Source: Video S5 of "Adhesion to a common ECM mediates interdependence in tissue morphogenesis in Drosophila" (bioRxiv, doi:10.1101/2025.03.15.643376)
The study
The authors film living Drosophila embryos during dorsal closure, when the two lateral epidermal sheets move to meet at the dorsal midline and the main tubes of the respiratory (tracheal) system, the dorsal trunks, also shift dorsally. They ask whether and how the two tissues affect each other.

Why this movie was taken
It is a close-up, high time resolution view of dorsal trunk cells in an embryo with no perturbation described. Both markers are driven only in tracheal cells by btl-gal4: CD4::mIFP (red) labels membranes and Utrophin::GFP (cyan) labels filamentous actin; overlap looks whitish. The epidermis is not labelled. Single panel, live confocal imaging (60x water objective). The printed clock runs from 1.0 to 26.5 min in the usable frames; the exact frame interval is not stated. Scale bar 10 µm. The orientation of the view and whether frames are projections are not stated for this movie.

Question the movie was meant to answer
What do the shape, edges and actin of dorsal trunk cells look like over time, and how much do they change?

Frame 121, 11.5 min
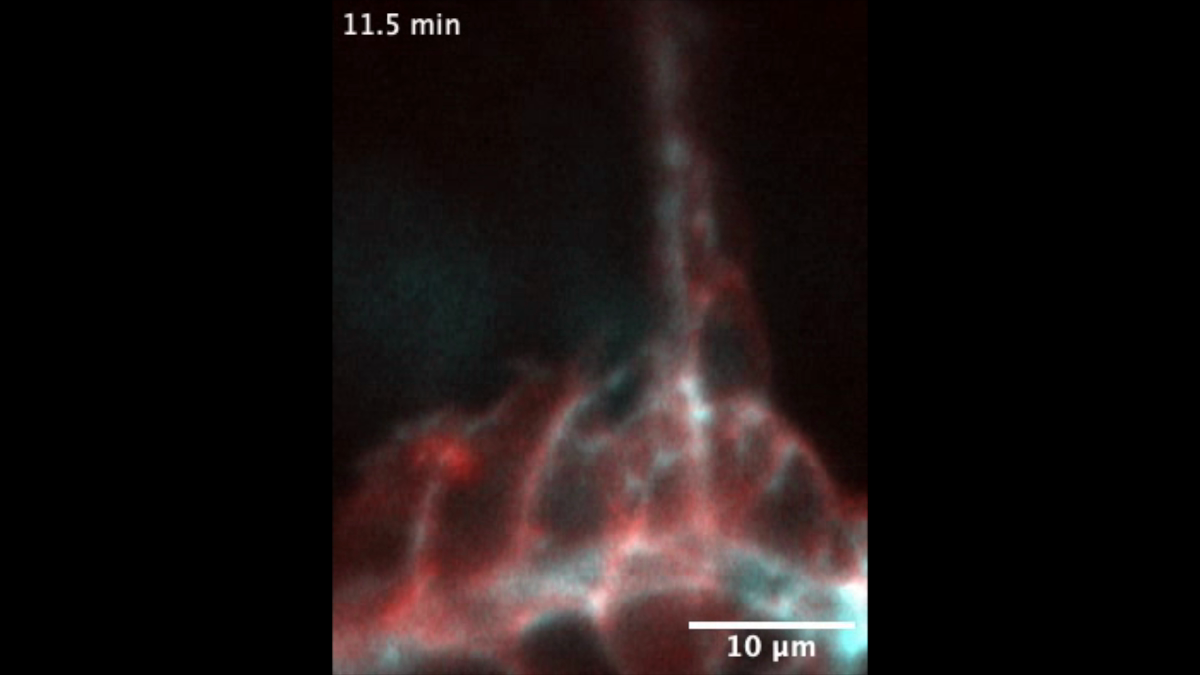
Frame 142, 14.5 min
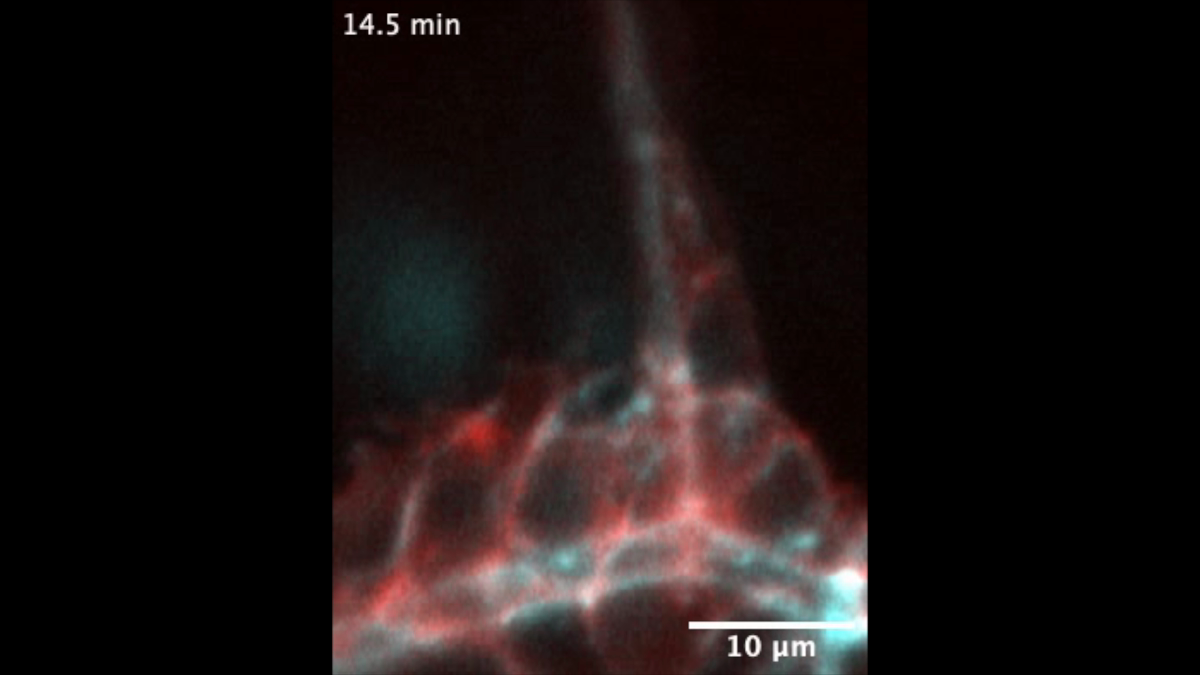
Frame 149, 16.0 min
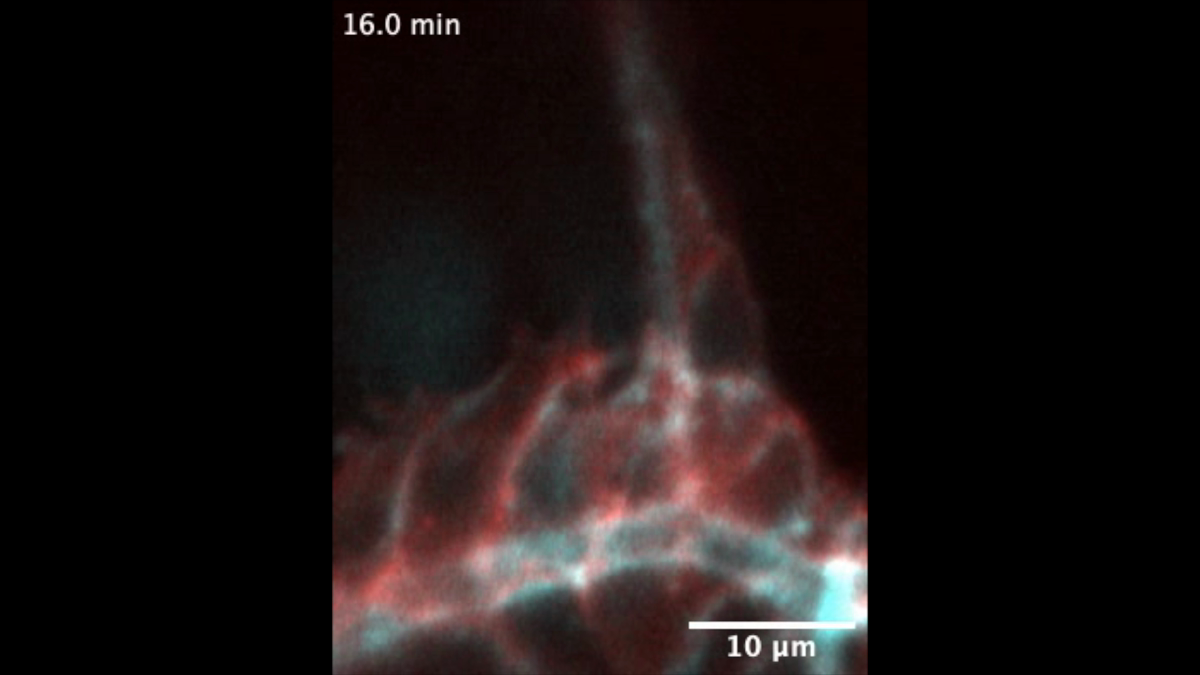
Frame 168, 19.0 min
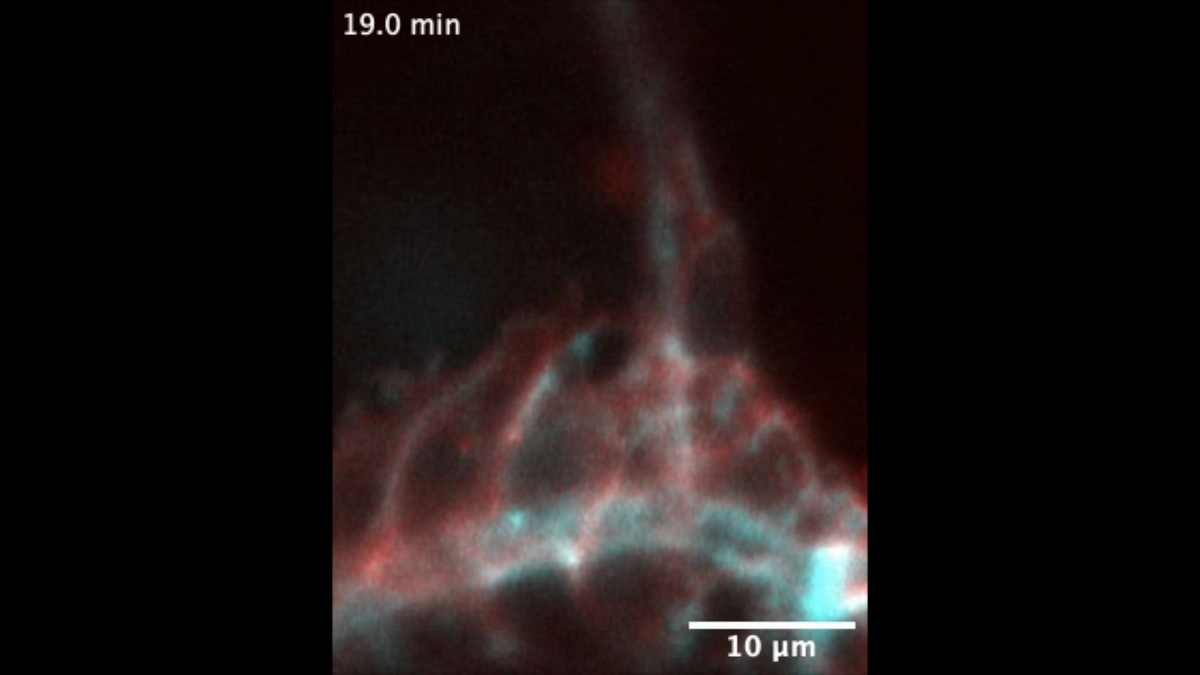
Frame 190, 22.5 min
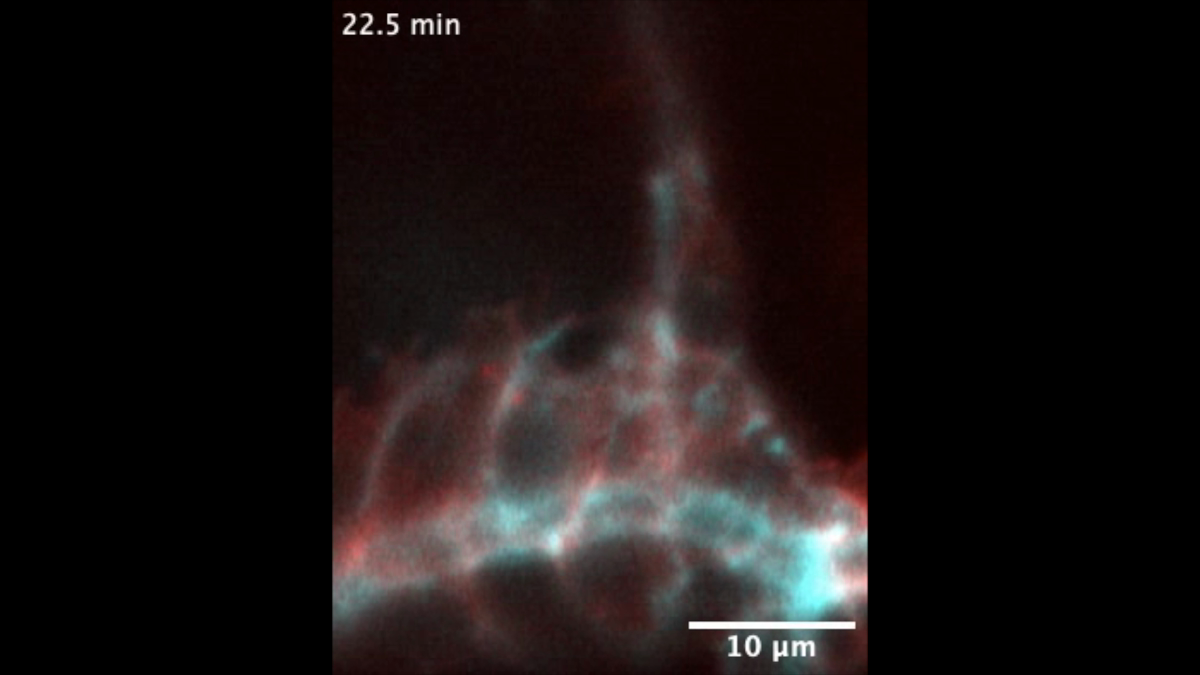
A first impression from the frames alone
A CD4::mIFP-rich, actin-poor body moves from cell to cell along the trunk's basal side and leaves it. Seen: a membrane patch becomes distinct at the outer end of one lateral contact from 10.5-11.5 min, is compact with short arms by 12.5-14 min, then reaches the outer end of the next contact by 15.5 min. It stretches over the gap at 16 min, is clear of the trunk by 17.5 min, and travels beside the branch before blurring and fading. Matching Utrophin::GFP is absent throughout. Its dwell, shape change and fast run along two structures suggest a guided carrier more than free drift. Inference: an unlabelled macrophage may collect tracheal membrane or carry a dying fragment. A shed membrane package or migrating tracheal fragment is also possible. GFP quenching in an acidic compartment could explain the missing actin signal.

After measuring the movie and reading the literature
A roving red speck crosses the fly trachea
In one fly embryo, one 2-micrometre speck that carries the membrane marker but little actin marker moves across the airway tube and off beside a side branch; remains of a dead cell carried by an unlabelled immune cell is the likeliest account, but no immune cell or death marker was imaged.

The tests that would identify this body (a macrophage label, a death reporter, an acid dye, a transgene-free control) do not exist in these movies, so its nature is inferred throughout.

What is seen: in one embryo, one compact body bright for the membrane marker CD4::mIFP sits at the outer end of a lateral contact for about two and a half minutes, crosses to the next contact, passes the gap and runs beside the dorsal branch. It is clear at 18 consecutive time points after duplicate frames are removed. In focus it is 1.7-3 um wide, mostly moving at 2.3-5.9 um/min; tissue drift is 1.3 um in 11 min, the other way. Free of the trunk its cyan-to-red ratio is about 0.15, against 0.90 in the trunk.

Some of the first reading does not hold. The body sharpens as the trunk itself refocuses, so birth at the contact is not shown. Its fading is mixed: fitted content holds from 18.5 to 20 min while the spot widens, but then falls, and a fixed aperture loses half by 19 min. Guidance rests on one projected path.

Repeats are few. A travelling body appears in 1 of 5 other movies opened: Video S6, a Dad-overexpression embryo with many round bodies, where the one I tracked cleanly moved 3.1-5.5 um per roughly one-minute step before stopping at a protruding cell. Video S3 has dots off the network whose motion I did not test. Video S4, the unperturbed close-up, has none roving.

The likeliest account, about 60%, is corpse clearance: material from a dead labelled cell inside an unlabelled macrophage. In print, loaded embryonic macrophages keep moving and GFP probes quench in acidic phagolysosomes, and dying epithelial cells leave basally and are engulfed. Dark round profiles near the trunk in Fig 2A look to me like corpses. Against it, no carrier outline or dying cell is visible, and low GFP also fits an actin-free membrane package. Passive displacement and autofluorescence remain open.

The preprint and published text do not mention it; Fig 3C stops at 2 min and Fig 3D shows similar bodies unmarked. The nearest paper I opened, PMC7612538, shows motile corpse-laden macrophages in the nervous system; what is left as new is one unidentified body at the dorsal trunk. A 2010 study of dying tracheal cells eaten by macrophages, recalled but not retrieved, would reduce even that. Interest is low. A macrophage-labelled embryo and a transgene-free control would settle it.

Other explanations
1. Extracellular corpse or package displaced passively by haemolymph or tissue movement: about 15%. For: round when free, no carrier seen. Against: dwell then run then stall; bodies in S6 move differently from others in the same field by eye.
2. Non-tracheal btl-expressing cell part, or far-red autofluorescent granule: about 15%. For: no transgene-free control; dots off the network in S3. Against: only that 2 um is small for a whole macrophage.
3. Shed migrasome-like package from trunk protrusions: about 6%. For: low actin marker, basal protrusions. Against: pinch-off not seen; appears as focus changes.
4. Vesicle inside trunk then branch cells: about 3%. Against: separate from the branch in the image plane at 17.5-18.5 min.
5. Drift, repeated frames or compression: about 1%; tested and excluded. 'Guided along two structures' rests on n = 1 path in projection and is not supported.

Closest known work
Nearest opened: PMC7612538: live imaging of embryonic macrophages carrying acidified, GFP-quenched corpses while staying motile. Same: possible event type and organism. Differs: CNS corpses, with macrophage, caspase and pH markers. Left as new: only one unidentified body at the dorsal trunk during dorsal closure. PMC10108703 (opened by passages): dying epithelial cells are extruded basally and engulfed; not about the dorsal trunk. PMC10952863 (opened by passages): review of embryonic efferocytosis. PMC8060507 (opened by passages): stage 15 macrophage speeds only in plots. PMC2830251 (opened by passages): hemocyte imaging; phagosomes appear as GFP-excluding circles. PMC4103782 (title and opening only). From memory, untested lead: Baer et al. 2010, Mech Dev, tracheal dorsal-branch cells extruded and engulfed by macrophages; not returned by three searches.

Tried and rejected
Drift as the cause: small and opposite. Repeated frames: collapsed. Birth at the lateral contact: not supported, onset coincides with refocusing by eye. Pure defocus as the cause of fading: not sufficient, fitted content falls after 20 min and fixed-aperture signal from 19 min. First S6 trackers, including bodies B and C, jumped or were unchecked and are not counted; body A was re-tracked and checked by picture. Right-edge haze: untrackable. Sharpness index: too coarse. Speed match with macrophages: no numerical value obtained.

